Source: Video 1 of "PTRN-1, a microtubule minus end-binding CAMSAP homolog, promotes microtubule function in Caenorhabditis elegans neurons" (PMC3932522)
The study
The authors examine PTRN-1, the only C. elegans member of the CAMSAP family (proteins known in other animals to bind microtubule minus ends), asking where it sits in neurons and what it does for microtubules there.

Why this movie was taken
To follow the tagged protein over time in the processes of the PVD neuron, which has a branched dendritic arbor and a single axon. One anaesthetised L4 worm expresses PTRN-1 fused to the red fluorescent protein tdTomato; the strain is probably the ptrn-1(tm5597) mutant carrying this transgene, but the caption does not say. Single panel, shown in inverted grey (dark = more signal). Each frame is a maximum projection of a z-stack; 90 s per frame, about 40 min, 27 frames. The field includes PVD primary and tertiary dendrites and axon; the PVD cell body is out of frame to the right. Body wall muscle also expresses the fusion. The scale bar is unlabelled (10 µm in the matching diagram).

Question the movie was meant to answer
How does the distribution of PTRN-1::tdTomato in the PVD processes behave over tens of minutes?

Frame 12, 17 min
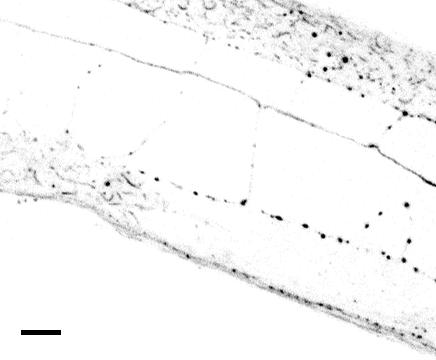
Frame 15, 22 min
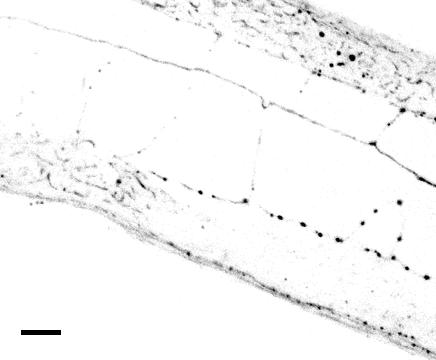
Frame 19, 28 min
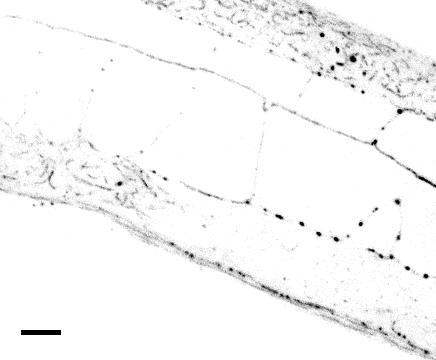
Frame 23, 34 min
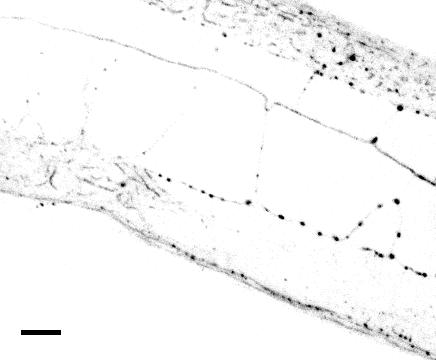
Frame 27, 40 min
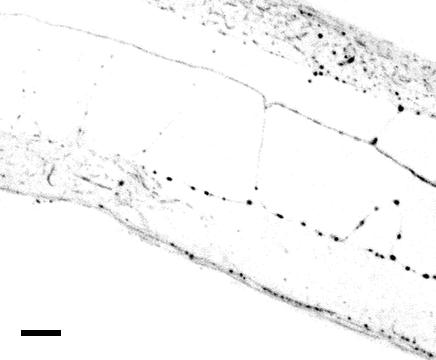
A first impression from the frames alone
Threads break into puncta in two separate dendrites, and probably in dorsal muscle, at about the same time. Seen: the ventral tertiary thread (28-29 min) becomes a row of puncta at 31-32 min. The dark streak along the dorsal tertiary beside the large focus beads over the same minutes. Dorsal muscle changes from long curved filaments (about 20-29 min) toward shorter dashes and dots (about 34-40 min). The notes treat the dendrite switches as local. Inference: near-synchrony on opposite sides of the animal, and perhaps in two cell types, suggests an animal-wide cue such as muscle tension, hypoxia, anaesthetic or light dose acting on PTRN-1 or microtubules. Ventral muscle keeps several arcs, so the switch is not complete, and a shared focus change remains the main alternative.

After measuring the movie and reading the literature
Dendrite threads bead up; animal-wide cue unproven
In a worm sensory neuron, a tagged microtubule-binding protein turned from threads into rows of dots in two branches at about the same time, but this coincidence happened once in one animal and does not show a signal acting on the whole animal.

What is untested comes first: nobody varied tension, oxygen, anaesthetic or light here, and only PTRN-1 is labelled. The cause and the mechanism of beading are therefore open.

The first reader saw a ventral and a dorsal dendrite thread break into dots together near 30 min, perhaps with dorsal muscle, and suggested a cue acting on the whole animal.

The ventral event is real. A thread at frames 19-20 becomes beads by frame 22. Unevenness doubles by the end, while summed signal across the event is flat. Blur does not turn the beads into the thread, and a reference punctum keeps its width. The dorsal streak beads in the same frames, but it is short, lies on muscle and leaves the field, and its unevenness follows a focus measure, so a depth change may contribute. The muscle change is seen in one of two dorsal patches and not as a change of length in ventral muscle.

Is the timing shared? The joint rise at frames 19-22 is bigger than under any other time shift, 1 of 27, but it was picked because it looked synchronous. Over all 27 frames the two dendrites do not correlate and share a state in only 11. At frames 10-13 they were opposite. Six segments here and seven in Video 2 show no common timing, in a noisy test. Against my reading, ventral muscle elongation tracks the ventral dendrite (detrended rho -0.63, p 0.04, one of 12 pairs). I put no shared cue at about 65%, and a shared cue at 15%.

The ventral segment had already beaded once and returned to thread. Signal was not constant over the whole movie, since it more than doubled before frame 18, and bead number fell clearly in only one of its two events. Video 2 shows a similar conversion in one ventral segment at frames 6-8.

The paper already says puncta divide, appear, dissolve and merge, not obviously in step with neighbours. It also shows a PVD dendrite nearly continuous in control and beaded after colchicine, so microtubule loss joins coalescence and membrane pearling, known in fish axons, as possible mechanisms. What is left as new is small: a thread-to-bead cycle in one untreated segment of one animal, with an untested mechanism.

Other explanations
1. Shared cue acting on PTRN-1 or microtubules in this animal: about 15%. For: the post hoc coincidence and the ventral muscle correlation. The source paper shows one cue that would look like this: after acute colchicine the PVD dendrite's PTRN-1 and microtubule marker appear as separate beads, while the control is nearly continuous (Fig 2G, H). Against: opposite states at f10-13, no whole-movie correlation, no consistent muscle change, and the segment re-threads. The worms in the movie were not given colchicine.

2. Focus, depth or roll. Under 5% for the ventral event: blurring beads (f27) by 3 px leaves CV 0.70, above the thread's 0.51; an isolated punctum's width shows no trend (1.20, 1.08, 1.41, 1.09 over f19-22, peak saturated); ventral CV is unrelated to focus area (-0.08). About 35% for the dorsal streak, whose CV does follow that area (0.60, p 0.04). More for muscle, where membrane and interior slices differ.

MECHANISM of beading, untested, not mutually exclusive:
a. Dendrite pearling with reporter following volume, about 35%. Seen in fish axons.
b. Coalescence of PTRN-1, about 30%. Beads fall in number in 1 of 2 ventral events, and two beads are replaced by one larger in Video 2 f10-11. PTRN-1 lacking its microtubule-binding CKK domain still forms PVD puncta.
c. Microtubule loss and regrowth under the reporter, about 15%.
d. Slow movement of separate clusters, about 20%.

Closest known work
NEAREST: PMC3932522 (source, passages and figures opened). Same movies; reports dividing, dissolving and merging puncta, and beaded PTRN-1 in a PVD dendrite after colchicine. Left as new: a thread state and a return to it within one untreated segment, measured in 1 segment.

PMC9714909 (passages opened): PTRN-1 puncta largely immobile in mature PVD, more dynamic in the growing distal part. No thread-to-bead conversion in the passages read.

PMC3930908 (passages opened): PTRN-1 punctate along touch neurites; no such time course in those passages.

PMC9239687 (passages opened): purified CAMSAP2 condensates fuse. In vitro.

PMC12114523 (passages opened): zebrafish axon pearls appear, travel and vanish in minutes; sister branches' average calibers largely uncorrelated. Membrane label, fish.

PMC6959270 (abstract only): TPX2-tubulin condensation on microtubules.

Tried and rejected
Synchrony: circular shifts, pairwise tests over 6 and 7 segments, early/late split, joint-rise test. Whole-movie tests negative; the post hoc joint rise positive (1 of 27). Focus: blur and reference punctum exclude it for the ventral event; the focus-area correlation leaves it open for the dorsal one. Bleaching or signal loss across the late ventral event: band sum flat. Muscle-wide switch: three thresholds, two dorsal patches and one ventral, not found. Repeated frames: none. Withdrawn: using the ventral stretch beyond the foot as an unaffected control, since it was already beaded. In a check faint-branch traces jump. In a check two reference points slid; one locked onto the isolated punctum at (319,233), the other was discarded. Band sums use display-scaled pixels with a few saturated (0-5 in the ventral box).

